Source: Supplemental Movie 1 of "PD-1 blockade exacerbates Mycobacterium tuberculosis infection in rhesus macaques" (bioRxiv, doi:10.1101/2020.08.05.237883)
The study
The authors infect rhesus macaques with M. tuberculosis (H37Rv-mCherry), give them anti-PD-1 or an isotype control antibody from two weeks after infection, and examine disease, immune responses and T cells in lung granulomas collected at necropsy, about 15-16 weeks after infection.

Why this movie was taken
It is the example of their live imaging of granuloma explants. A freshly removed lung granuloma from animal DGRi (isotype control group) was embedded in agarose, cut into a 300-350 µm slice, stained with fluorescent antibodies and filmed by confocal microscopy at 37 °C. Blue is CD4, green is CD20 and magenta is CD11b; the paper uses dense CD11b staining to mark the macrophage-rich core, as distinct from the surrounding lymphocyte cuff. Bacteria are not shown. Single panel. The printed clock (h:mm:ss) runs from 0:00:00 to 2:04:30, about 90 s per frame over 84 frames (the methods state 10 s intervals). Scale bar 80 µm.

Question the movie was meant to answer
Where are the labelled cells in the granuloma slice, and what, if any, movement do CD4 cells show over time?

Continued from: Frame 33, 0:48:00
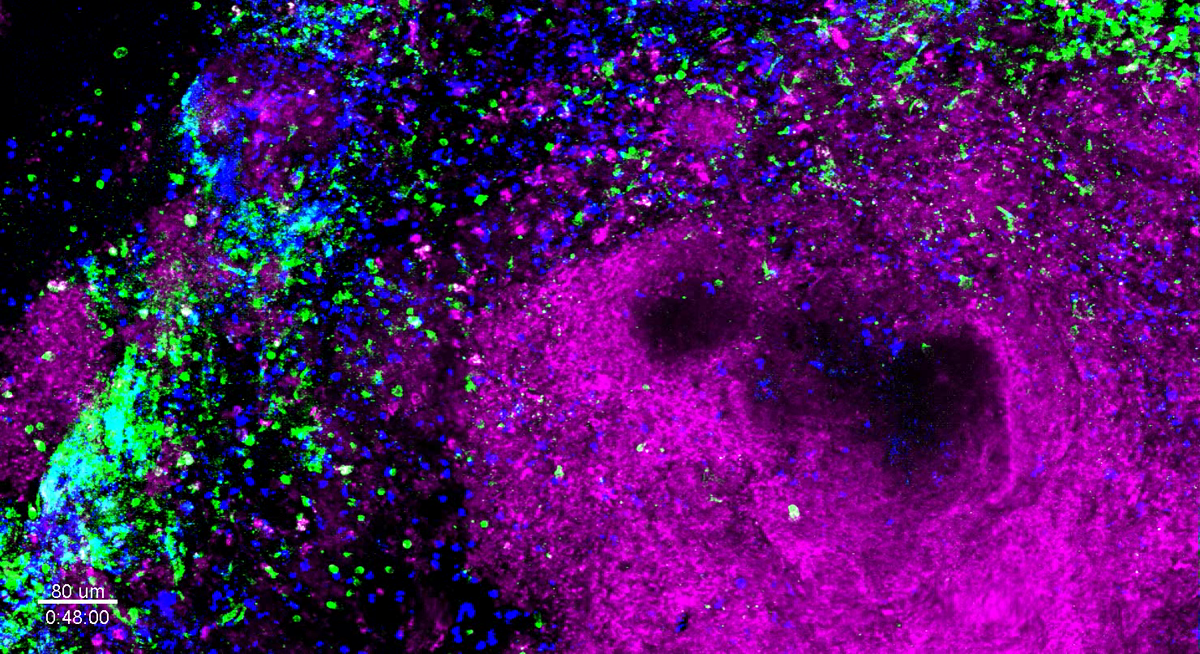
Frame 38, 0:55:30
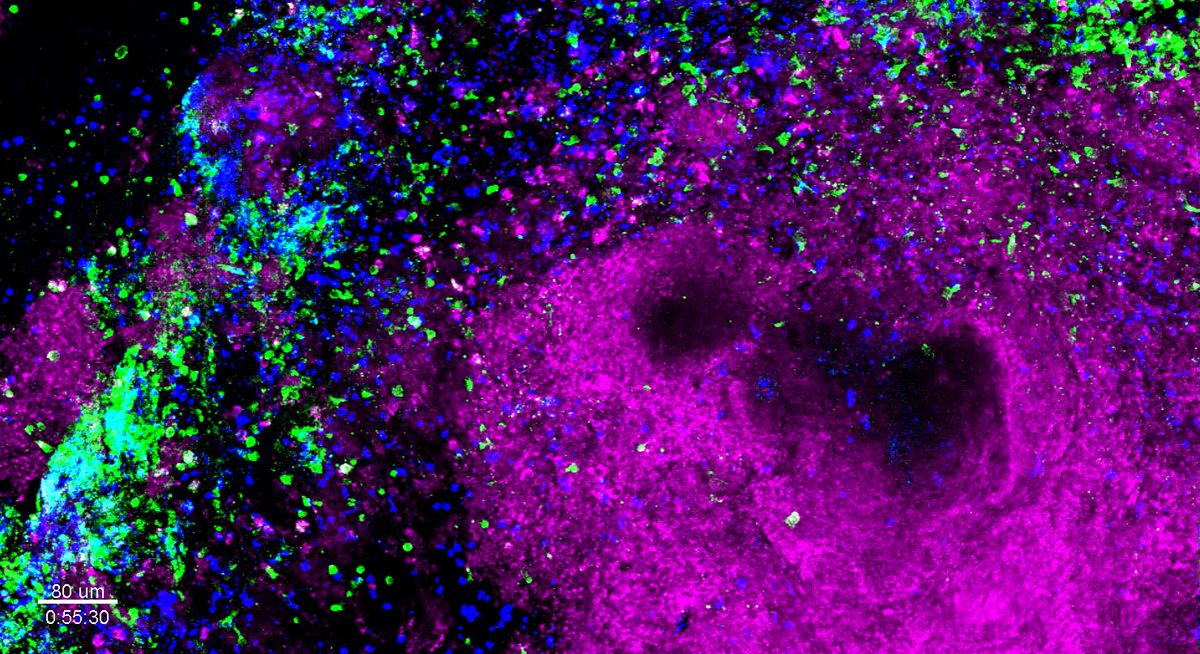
A CD4 cell and a CD20 cell now run through the core almost in single file. The CD4 cell that left its long pause stretches into a thin, trailing body and crawls about 65-70 µm in 7.5 minutes (roughly 9 µm/min) from the smaller hollow toward the larger one. It stays some 15-30 µm behind the CD20 cell that had paused beside the same hollow and that moves about 70 µm. A shared path of low resistance or a common cue would explain this; one following the other is possible, but one pair cannot show it. In mouse BCG and Leishmania granulomas, T cells also move at near lymphoid-tissue speeds, with some local constraint (PMC4779128).

Other core CD20 cells are pausing. The bright deep cell stays within about a cell width while its outline changes, and the one nearer the left margin holds still before a late shift of roughly 15 µm. At the core's upper margin, the stretched CD20 cell crawls 35-40 µm outward (about 5 µm/min), so traffic there is not only inward. In the cuff, CD20 cells still stretch, branch and round up, including one that lingers against the stationary mixed-label cell nearer the core.

Most cuff CD4 cells hold position, and I see no CD4 cell cross in from the cuff.

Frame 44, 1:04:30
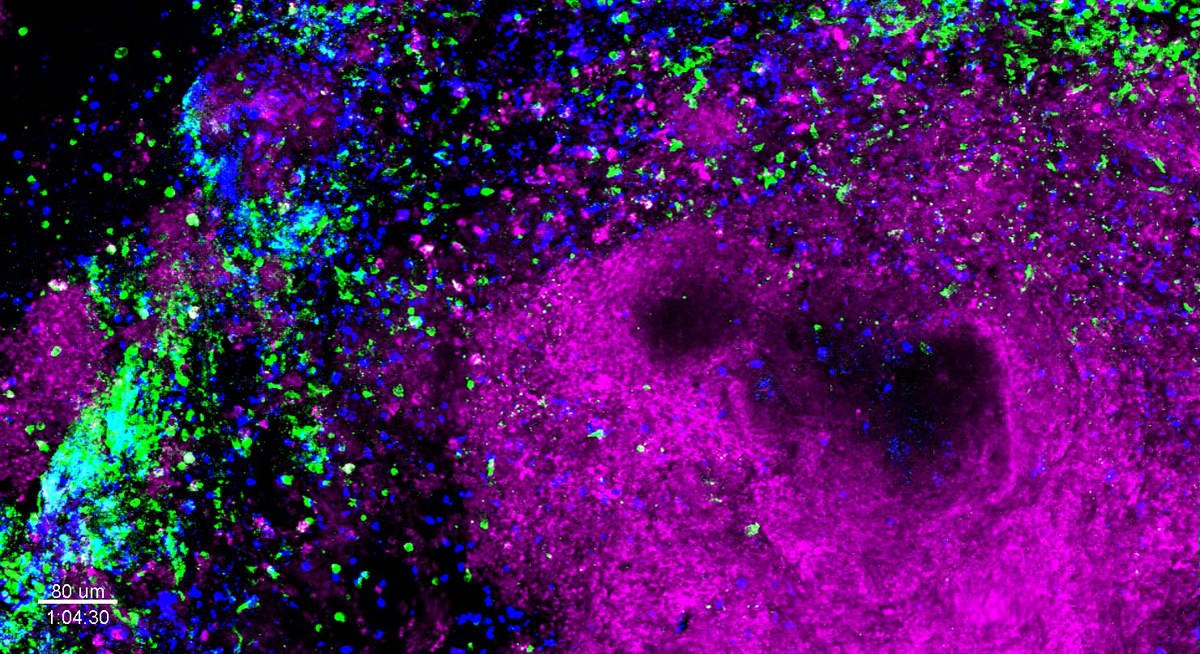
The bright CD20-bearing cell deep in the core resumes crawling, so its long stall was reversible and not a loss of viability. It first lengthens almost in place, then speeds up, travelling about 40 µm in 9 minutes away from the hollows, and looks dimmer by the end, probably because it is sinking out of focus. Stretching before displacement fits a front that finds a path before the rear releases.

At the core's upper margin, CD20 traffic appears to run both ways. One elongated cell moves roughly 35 µm toward the hollows before fading, while a second heads back into the cuff. Farther out, CD20 cells gather into a clump beside a small CD11b-rich patch and stay there; adhesion or a local attractant could hold them.

CD4 cells are also migrating in the core. A stretched CD4 cell, coming from the tissue below the larger hollow, crawls about 60 µm over it in 7.5 minutes (roughly 8 µm/min), drawing out and rounding up as it goes. The CD4 cell that trailed a CD20 cell earlier slows and turns between the hollows. Both behave like the moving CD20 cells, so a CD4-wide block on motility is unlikely. Most traceable cuff CD4 cells hold position, and I see no cuff-to-core crossing.

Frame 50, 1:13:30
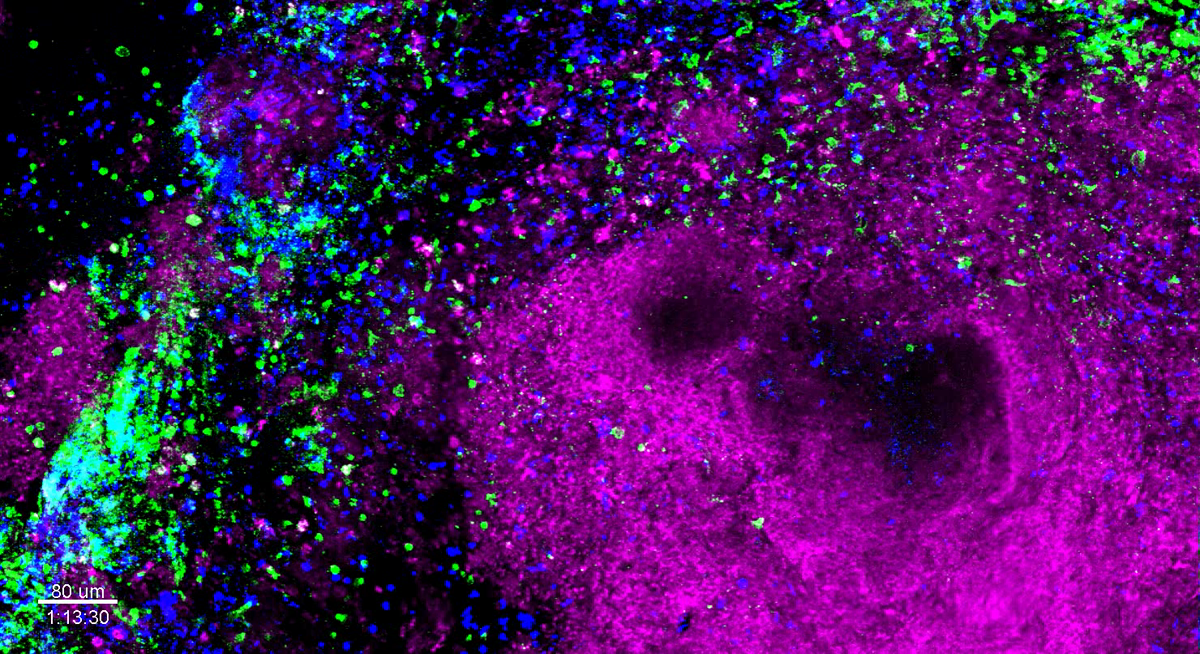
CD20-positive cells in the cuff are forming and releasing short-lived groups, so local clustering here need not mean lasting arrest. Between the CD4-CD20 aggregate and the stationary mixed-label cell nearer the core, a compact CD20 group draws out within minutes into bent strands. Around 1:09 it forms a chain tens of micrometres long, and by the end it lies as more separate, compact bodies. The mixed-label cell beside them stays in place, which fits lymphocytes crawling past one another and past a fixed neighbour. Overlap in depth could still exaggerate their contact.

In the core, one CD20-bearing cell appears about 20 µm deeper, only about 2 µm/min, while a brighter one lower down changes outline and wanders within about 20 µm. Slow, independent pacing continues.

A CD4 cell outpaces both: it crosses the CD11b-positive tissue above the smaller hollow, about 50 µm in 4.5 minutes (roughly 11 µm/min), before becoming hazy, probably by changing depth. Other CD4 bodies near the larger hollow shift slightly, and most traceable cuff CD4 cells hold position. I see no cuff-to-core crossing after more than 70 minutes, though faint or out-of-focus entrants could be missed.

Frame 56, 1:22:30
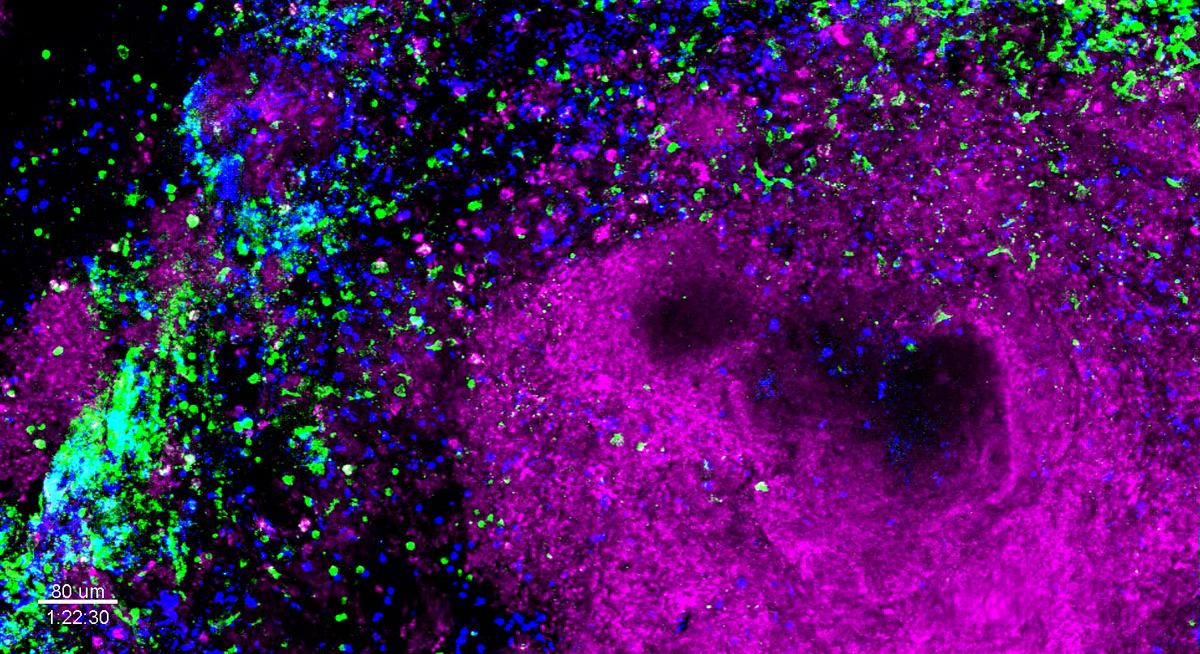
CD20-positive cells in the core have switched back into travel, and two now head toward the hollows from opposite sides. At the core's upper margin, a stretched CD20-bearing cell advances in same-direction steps to the rim of the larger hollow. It covers at least 50 µm at about 6-7 µm/min, then shortens and broadens there. Below the hollows, the bright cell moves about 35-40 µm toward them (roughly 4 µm/min), while another CD20-bearing cell nearby hardly shifts. Such separate pacing fits self-driven crawling; converging headings could reflect a shared cue or easier paths, but two tracks cannot show chemotaxis.

In the lower cuff, a compact CD20 group loosens into strands with a thin process reaching outward, then into more separate bodies, extending the pattern of brief grouping.

CD4 cells are moving on both sides of the core's left margin. Just inside it, one crawls about 35 µm among CD11b cells in 4.5 minutes (roughly 8 µm/min). Just outside, a bright CD4 cell in the CD11b-poor cuff creeps about 15-20 µm toward the margin over the same time. Most other traceable cuff CD4 cells hold position, and those over the larger hollow shift only slightly. I have not yet seen a CD4 cell complete a crossing.

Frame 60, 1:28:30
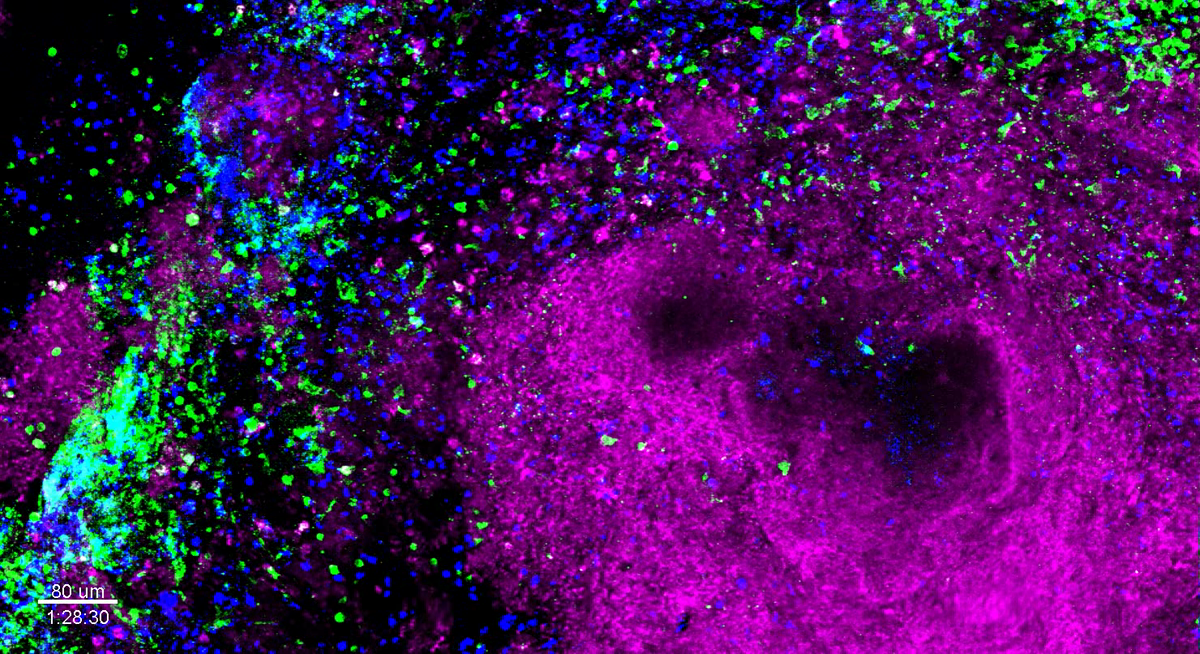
A CD20-bearing cell is now moving fast through the CD11b-poor part of the core. The cell that had broadened at the larger hollow's rim stretches again and runs toward the smaller hollow. It covers about 85 µm in 6 minutes (roughly 14 µm/min), slowing only in the last step as it becomes compact among CD4 cells. A small spot beside its path stays put, so self-driven crawling is likelier than fluid flow or tissue drift. Looser material or an exposed surface may offer less resistance than packed macrophages. CD4 and CD20 signals overlap where it stops; contact is possible, but so is superposition.

Below the hollows, the bright CD20-bearing cell advances about 30 µm, curving toward them, while its neighbour stays within a cell width. The two travellers still converge, but no shared cue is shown.

At the core's left margin, traffic runs both ways. The CD4 cell approaching from the cuff goes another 25 µm or so (about 4 µm/min) and reaches the edge of the CD11b tissue. Nearby, a CD4 and a CD20 cell leave the outer core together, about 30 µm toward the cuff. In the cuff, CD20 cells reshape around the stationary mixed-label cell, and most other traceable CD4 cells hold position.

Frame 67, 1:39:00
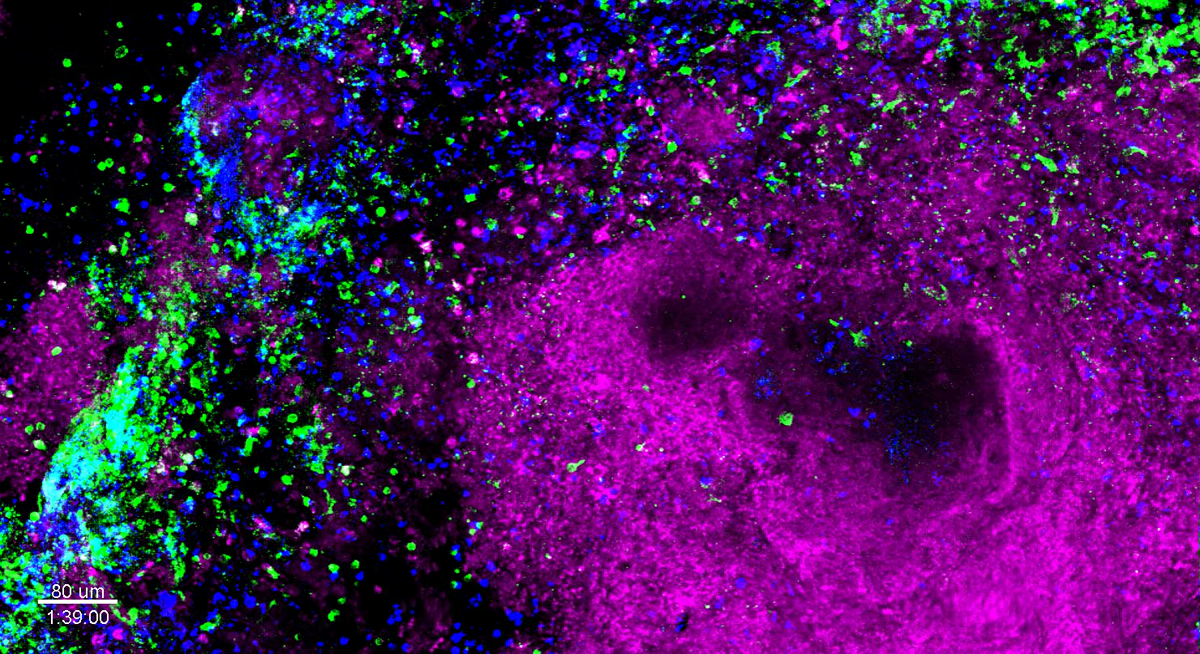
The CD20-bearing cells in the core stop converging, which weakens the idea of one shared cue. The bright cell below the hollows keeps crawling, covering about 45-50 µm in 10.5 minutes (4-5 µm/min), and reaches the CD11b-poor zone as a compact body. Its previously still neighbour now stretches and moves roughly 40 µm the other way, farther from the hollows. These opposite paths through a core whose outline stays fixed point to independent crawling. The fast traveller has apparently stopped its run. CD20-bearing cells remain among the CD4 bodies there, drawing out and shifting only locally, so the pause may reflect contact, though identity is uncertain in the overlap.

In the lower cuff, a compact CD20 cell disappears from beside a stationary CD11b-positive cell, which keeps its place. It probably crawled off or left focus, so some mixed labelling is two apposed or superimposed cells.

One CD4 cell now appears to pass from cuff into core. The cell that reached the left margin moves along and just inside it, ending about 10 µm within the CD11b tissue. It shrinks to a small spot on the way before regaining size, probably by dipping out of focus, so its identity is likely but not certain. Most other traceable cuff CD4 cells hold position.

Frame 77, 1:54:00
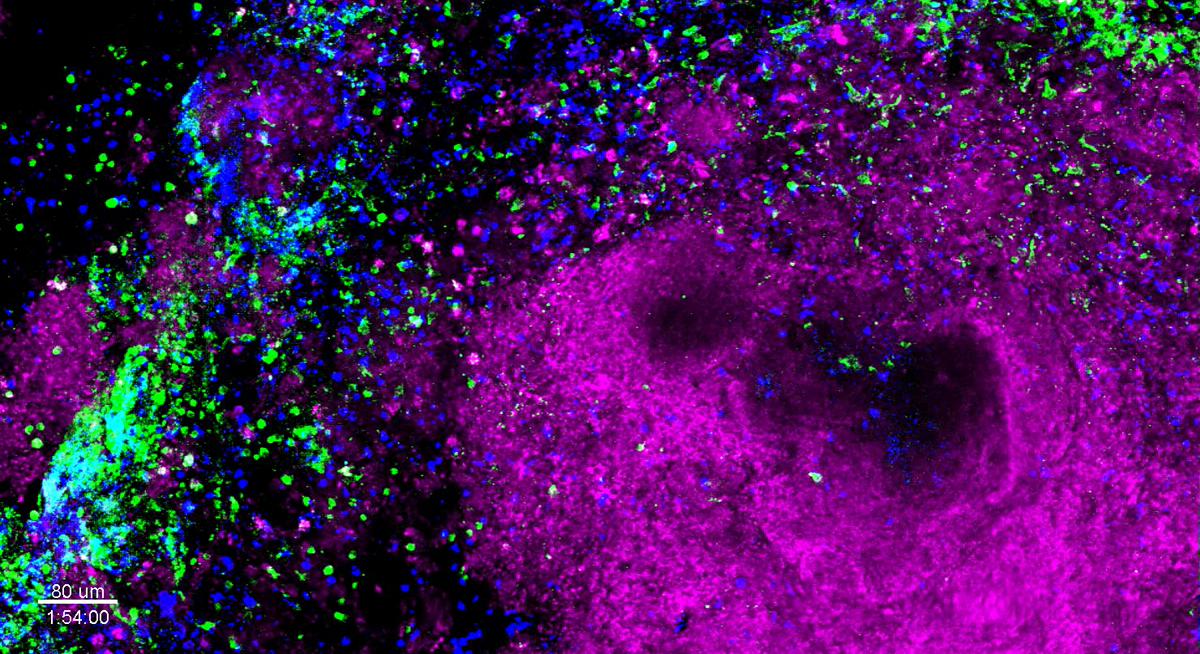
The bright CD20-bearing cell in the core has turned round, so its earlier approach to the hollows was one leg of a wandering path, not homing. From the CD11b-poor zone it goes back into denser CD11b tissue, covering about 60-65 µm in 15 minutes (roughly 4 µm/min), slowest at first, and it looks more mixed-label at the end. The core outline does not move with it, as expected for active crawling. A change in local contacts or resistance could explain the turn, but no cue is visible.

Among the CD4 bodies by the larger hollow, a CD20-bearing cell stretches to a thin strand by about 1:50 and is shorter again by 1:54, with little net travel. In the cuff near the CD4-CD20 aggregate, a rounded CD20-bearing cell flattens to a crescent and then elongates, while the bright mixed-label cell nearby stays anchored.

The CD4 cell that passed the left margin goes deeper, to about 25 µm inside the core by 1:43, where it meets a second CD4 cell crawling up through the outer core. One of the pair continues along the core's outer zone, about 60 µm in 13.5 minutes for the second cell's likely path, but their identities may swap at the meeting. CD4 entry is thus possible but shallow and rare here; most traceable cuff CD4 cells still hold position.

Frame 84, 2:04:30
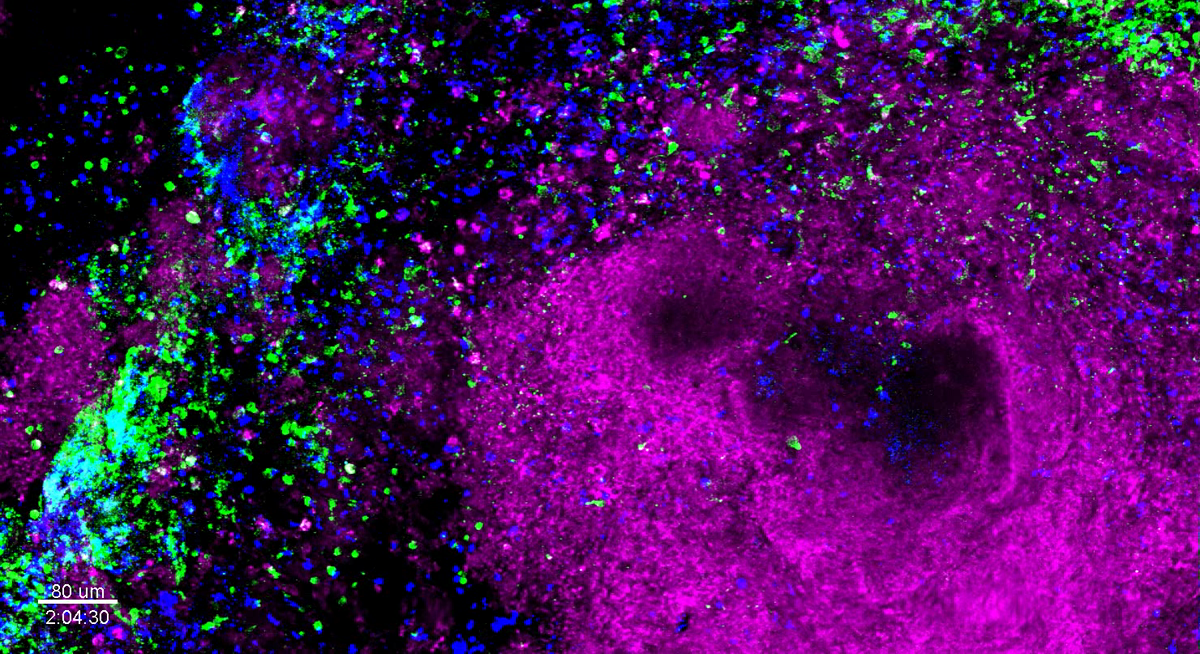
The bright CD20-bearing cell in the core turns yet again, heading back toward the hollows over about 35-40 µm in 10.5 minutes (roughly 4 µm/min). These reversals inside a fixed core outline support a wandering search rather than homing. The cell now looks less mixed-label, so part of that mixing probably came from overlap. Among the CD4 bodies, a CD20-bearing cell probably shifts about 40 µm to the larger hollow's rim by 2:00, then holds there. Nearby, another CD20 cell and a CD4 cell move together over the hollow for several minutes, a possible lasting contact. In the cuff, CD20 cells still curl and stretch around a bright mixed-label cell that does not move.

In the outer core, a CD4 cell continues to crawl among CD11b cells, turning back on itself by about 20 µm. CD4 behaviour is thus mixed: most cuff cells sit still, while a minority, especially within the core, migrate as fast as CD20 cells, and one probably came in from the cuff. Brief or missing antigen contact would let cells keep moving, and adhesion, antigen contact, antibody binding or myeloid CD4 labelling could hold others. In mouse granulomas only a minority of antigen-specific T cells make long contacts, suggesting limited antigen display (PMC4779128). One isotype-treated slice cannot reveal PD-1's role.

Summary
This tuberculous granuloma keeps a fixed architecture while many of its immune cells crawl. A CD11b-rich myeloid core encloses CD11b-poor hollows, and CD4 and CD20 cells concentrate in the surrounding cuff, from 0:00 to 2:04:30. CD20-bearing cells, probably mostly B cells, move in bouts. One deep in the core travelled at about 8 µm/min by 0:21, turned, stalled from about 0:33 to 0:57, resumed by 1:04:30, and reversed course by 1:54 and again by 2:04:30, which looks like wandering rather than homing. Another crossed the core's upper edge near 0:30, and a third ran at about 14 µm/min to 1:28:30. CD4 cells do the same, but fewer of them at once. One sat over the smaller hollow for about 40 minutes, then left at up to 9 µm/min behind a CD20 cell (0:48 to 0:55:30), and others in the core reached 12-17 µm/min. The stable core outline makes active crawling likelier than drift, but what guides or stops the cells is unknown.

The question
The movie answers both parts, with limits. CD4 cells lie mainly in the cuff, many near CD20 cells, with scattered CD4 bodies in the dense CD11b core and over its hollows (0:00:00, 2:04:30). Over any 15 minutes, about three quarters of cuff CD4 bodies still covered their starting spot, against about half of those in the core and hollows. Crowding can make a replaced cell look still, so these are upper estimates. CD20 cells were much more mobile in the cuff above the core (about one fifth stayed), but not in the cuff beside it (about two thirds). The moving CD4 minority travelled 30-100 µm per run, for example at 0:28:30-0:36, 0:40:30-0:46:30 and 0:55:30-1:03. One CD4 cell appeared to cross from cuff to about 25 µm inside the core (1:18-1:43), its identity likely but not certain. Entry was therefore rare and shallow, not absent. Focus changes, 90 s spacing and possible CD4 on myeloid cells limit this, and there is no anti-PD-1 comparison.

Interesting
CD4 and CD20 cells crawl through the same core and sometimes together: in single file at 0:48-0:55:30, leaving the outer core at 1:22:30-1:28:30, and over the larger hollow near 1:57. B and T cells may share easy paths or be in contact. I am fairly sure of the motility, less of identity, depth and contact. Z-stacks with CD3, CD79a and a myeloid marker, and a test of pairing against chance, would help.

Labelled cells become steadily more numerous beyond the slice's outer edge: CD4 bodies roughly 10 to 25 and CD20 bodies 5 to 16 between 0:00:00 and 2:04:30. Most cells tracked over distance there move away from the slice, slowly (around 1 µm/min), while a large CD20 body among them stays put, so simple bulk flow is unlikely. CD4 and CD20 cells may be leaving the cuff; settling or loosening is not excluded. Fixed or motility-inhibited slices would help.

Some CD4 signal over the larger hollow is speckled. The patches are present from the first frames, keep their places and slowly brighten, roughly doubling by 2:04:30, so they behave like antibody gathering on debris, shed membrane or dead cells and not like crawling cells. Confidence is moderate for the behaviour and low for the cause. A viability dye, a CD3 co-label and an isotype-stained slice would separate these.

